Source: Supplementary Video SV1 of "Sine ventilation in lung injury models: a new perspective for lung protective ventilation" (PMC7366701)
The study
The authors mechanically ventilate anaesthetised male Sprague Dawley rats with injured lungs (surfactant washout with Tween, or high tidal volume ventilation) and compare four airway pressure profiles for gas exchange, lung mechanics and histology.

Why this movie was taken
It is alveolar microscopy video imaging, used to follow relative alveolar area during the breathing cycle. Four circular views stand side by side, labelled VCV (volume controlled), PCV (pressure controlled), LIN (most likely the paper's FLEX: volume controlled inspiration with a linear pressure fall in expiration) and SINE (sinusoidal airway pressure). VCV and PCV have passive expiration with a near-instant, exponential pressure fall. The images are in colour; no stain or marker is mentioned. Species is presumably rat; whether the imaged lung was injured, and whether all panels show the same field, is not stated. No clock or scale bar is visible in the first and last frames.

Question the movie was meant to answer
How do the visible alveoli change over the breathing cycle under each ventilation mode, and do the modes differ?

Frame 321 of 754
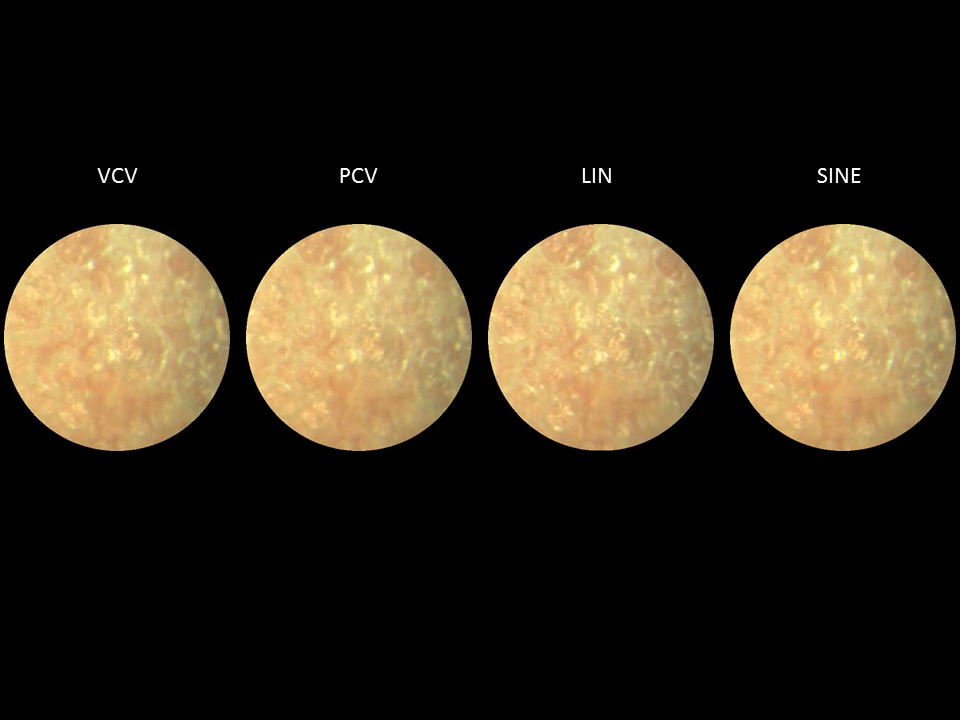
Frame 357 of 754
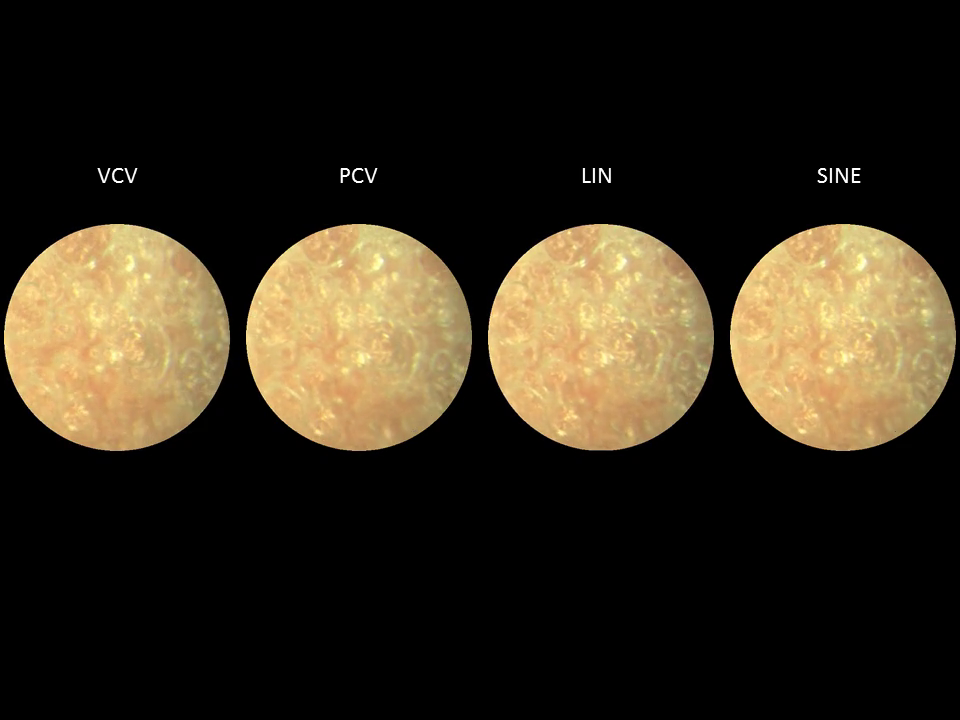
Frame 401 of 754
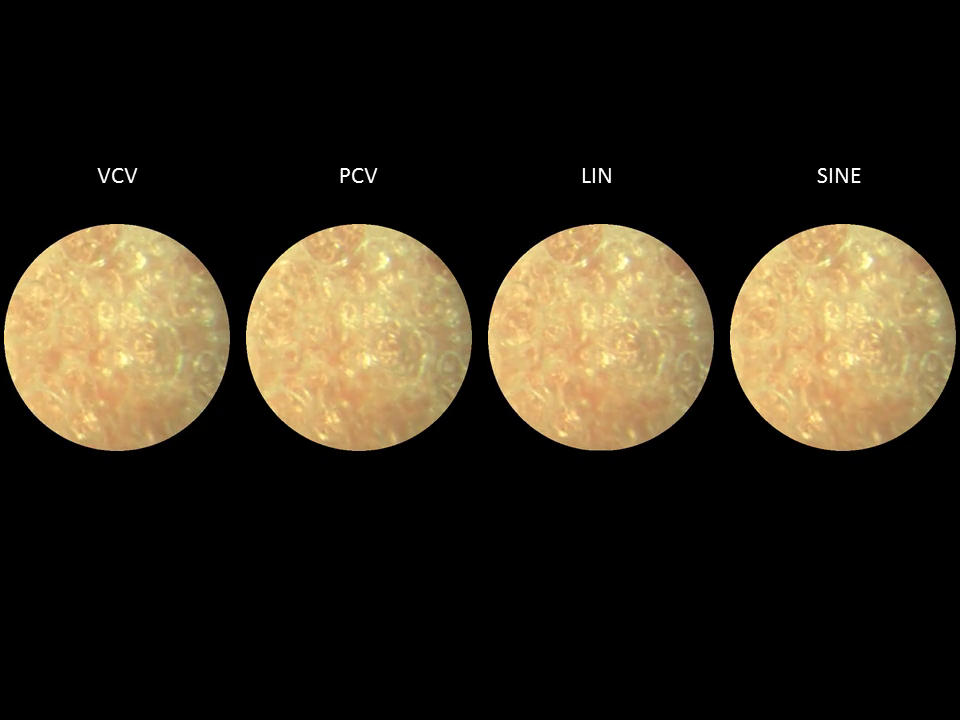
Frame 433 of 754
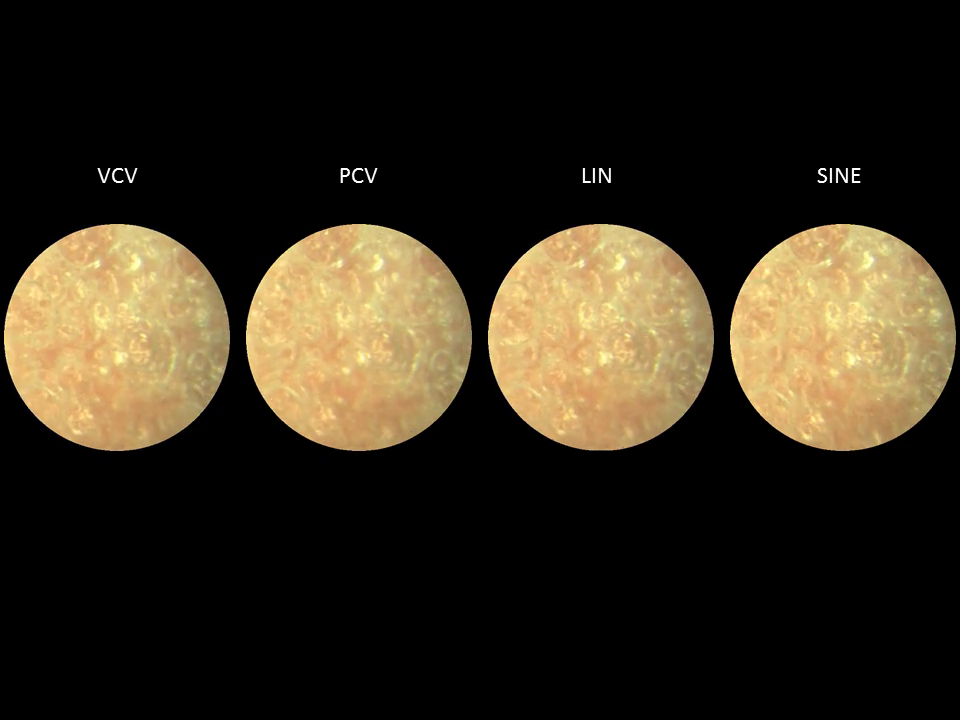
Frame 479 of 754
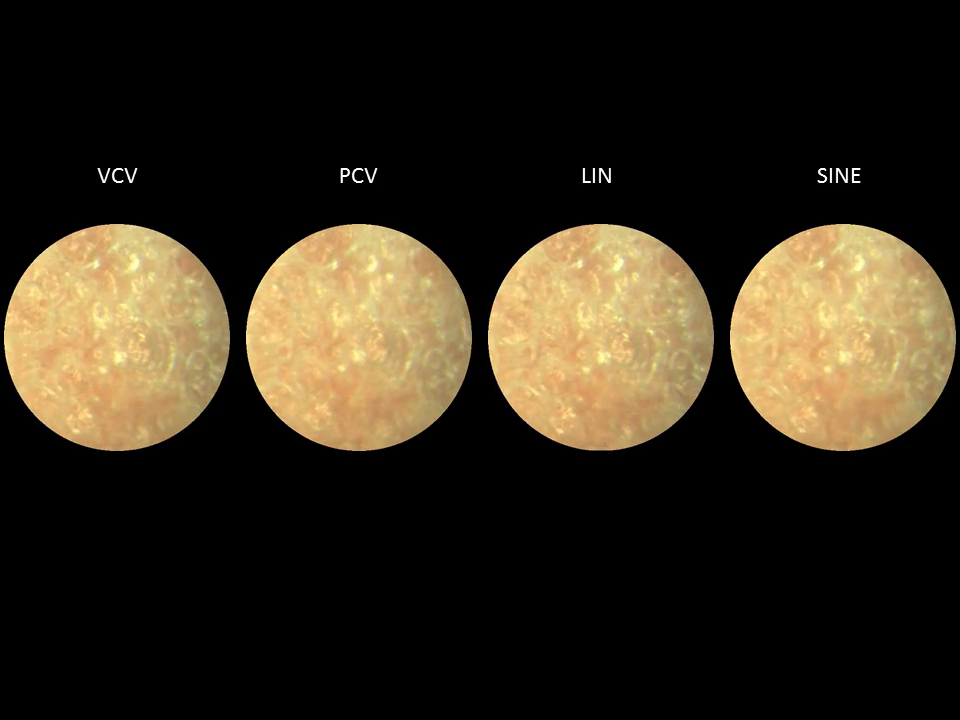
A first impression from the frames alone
SINE tissue stays at rest too long and fills too abruptly for the near-linear tissue that LIN recoil implies. Seen: SINE is near rest from about frame 412 to 428 (17 of 47 frames per breath). It then goes from about a third to four fifths of its expansion within one frame of the breath (385 to 387; breath stage of 197 against 245). LIN recoil is close to linear in time. Inference: a pure sine driving a linear tissue would be within a tenth of its minimum for only about a fifth of the cycle (9-10 of 47 frames), with similar rise and fall. If LIN pressure really falls linearly, the two modes do not fit one linear pressure-area relation. Possible explanations are an opening threshold with hysteresis on the inflation limb only, a pressure waveform that was not sinusoidal at the alveoli, or a splice or dropped frames in the SINE clip.

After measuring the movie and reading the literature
"Sine" breath's long rest mirrors its pressure curve
In the sine panel the lung surface rests for about 40% of the breath and then fills abruptly; the paper's own pressure trace, which is not a plain sine, shows the same rest, rise, hold and fall, and the movie appears to repeat one short clip.

The question was whether lung tissue under SINE stays empty too long and fills too suddenly to be following a sinusoidal pressure. Two limits come first. The pressure recorded with this clip is not available, so cause can only be inferred. And although the pattern appears in 15 of 15 complete cycles, these are most likely copies of one breath.

The motion is real. Tracking 88 surface patches, SINE tissue lies below a tenth of its excursion for 20 of 47 frames; image matching gives 21, a pure sine 9. Filling is abrupt: 0.39 of full movement at stage 20 and 0.98 at stage 21, plain to the eye between frames 385 and 387. LIN recoil in the same field is gradual.

The puzzle comes from taking 'sinusoidal' literally. Fig. 1a shows a SINE airway pressure with a quick rise, plateau, slower fall and long stay at PEEP. Scaled to the breath, it lies below a tenth of its range for 18.1 frames, rises in 5.6 and falls in 11.3. It follows SINE tissue better (0.989) than FLEX pressure does (0.930), and LIN tissue follows FLEX better (0.978) than SINE (0.950). These correlations discriminate weakly, since a plain sine still reaches 0.955; the length of the rest is the better evidence. So the rest and the unequal rise and fall are most simply the ventilator's waveform. The first reader listed that possibility. The claimed misfit with LIN is not established, because FLEX pressure is itself curved and the traces are not from this clip.

One measurement goes against a full explanation. The tissue covers 0.59 of its excursion in one frame, where the published pressure could cover 0.19, or 0.37 in two frames. SINE and LIN also reach equal states at different Fig. 1 pressures, though one or two frames of misalignment could do that. The clip cannot decide. Images repeat every third frame at the same stages in all panels, and after frame 47 only 4 of 353 SINE frames, and none in the other panels, depart even slightly from the same 47-image cycle. A lost image or a faster pressure rise would suffice. LIN and VCV show no such step (0.18 and 0.15), and the lung was described as healthy and at PEEP 5, so threshold opening is unlikely but not excluded.

A side finding: SF1b shows SINE emptying later than FLEX, while this movie and Fig. 1a show it reaching rest earlier. SF1b pools three repeats of hand-picked alveoli, so this is a question for the authors, not biology.

Conclusion: the observation holds for one breath and the paper's own pressure figure accounts for most of it. Low interest.

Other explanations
1. Opening threshold on the filling limb. FOR: the 0.59 step exceeds the trace's 0.19-0.37 over 1-2 frames; SINE filling pressures at states 0.4 and 0.6 are 20.2 and 21.4 against 13.2 and 16.3 cmH2O in LIN. AGAINST: LIN and VCV fill the same field in small steps (largest 0.18 and 0.15); lung described as healthy, ex vivo, PEEP 5; SINE pressure climbs about 4 cmH2O per frame, so a 1-2 frame misalignment produces the filling difference. Count: 1 breath. About 10% as a contributor to the step; it is not needed for the rest.
2. Lost or re-timed images at the step. FOR: stage-locked duplicates and looping show the clip was re-timed. AGAINST: no direct evidence of a cut at stage 20-21. Cannot explain the rest. About 50% as a contributor to the step.
3. Airway resistance and lag. Would delay and smooth filling, not sharpen it. Minor.
4. LIN and SINE share no single pressure-area relation. Recoil pressures at states 0.8/0.6/0.4/0.2: LIN 19.6/14.1/11.3/7.5, SINE 21.5/19.7/14.9/12.2 cmH2O. This goes against my reading at face value; one or two frames of misalignment and traces from another recording prevent a verdict. FLEX pressure is also convex rather than linear.

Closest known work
Nearest: PMC7366701 (opened; the source). Same: Fig. 1a plots the dwell-rise-hold-fall pressure and SF1b the alveolar area. Differs: pressure and area are not overlaid. Left as new: only that overlay, the clip's looping, and the SF1b/movie ordering mismatch; none is new biology.
PMC3061808 (opened, abstract): same Freiburg group, rat subpleural alveolar area against airway pressure; area gain 12-40% smaller under dynamic than static conditions. No sine profile.
PMC4069582 (opened, abstract): rat subpleural alveoli; recruitment depends on pressure and time, size stable once recruited. Bears on the threshold rival; slow manoeuvres.
PMC3363523 (opened, abstract): FLEX in pigs; inspiratory and expiratory compliance differ at low PEEP. Global, not alveolar.
PMC2206429, PMC7105828: seen in search only, not opened.

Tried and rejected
Whole-field optical flow against one rest frame failed at large motion and was discarded. Grey-level principal components were used only for the period. Matching to all LIN phases with a mask near the edge had poor contrast; replaced by a recoil-only ruler, which saturates near full expansion, so independent landmark tracking was added and agrees. Pressure curves were digitised by eye. All onsets and all mode-by-trace pairings were then tried: VCV tissue fits FLEX and SINE pressure equally (0.923, 0.925), so correlation alone is a weak test. VCV and PCV traces were not digitised. The loop test was extended from five stages to all.

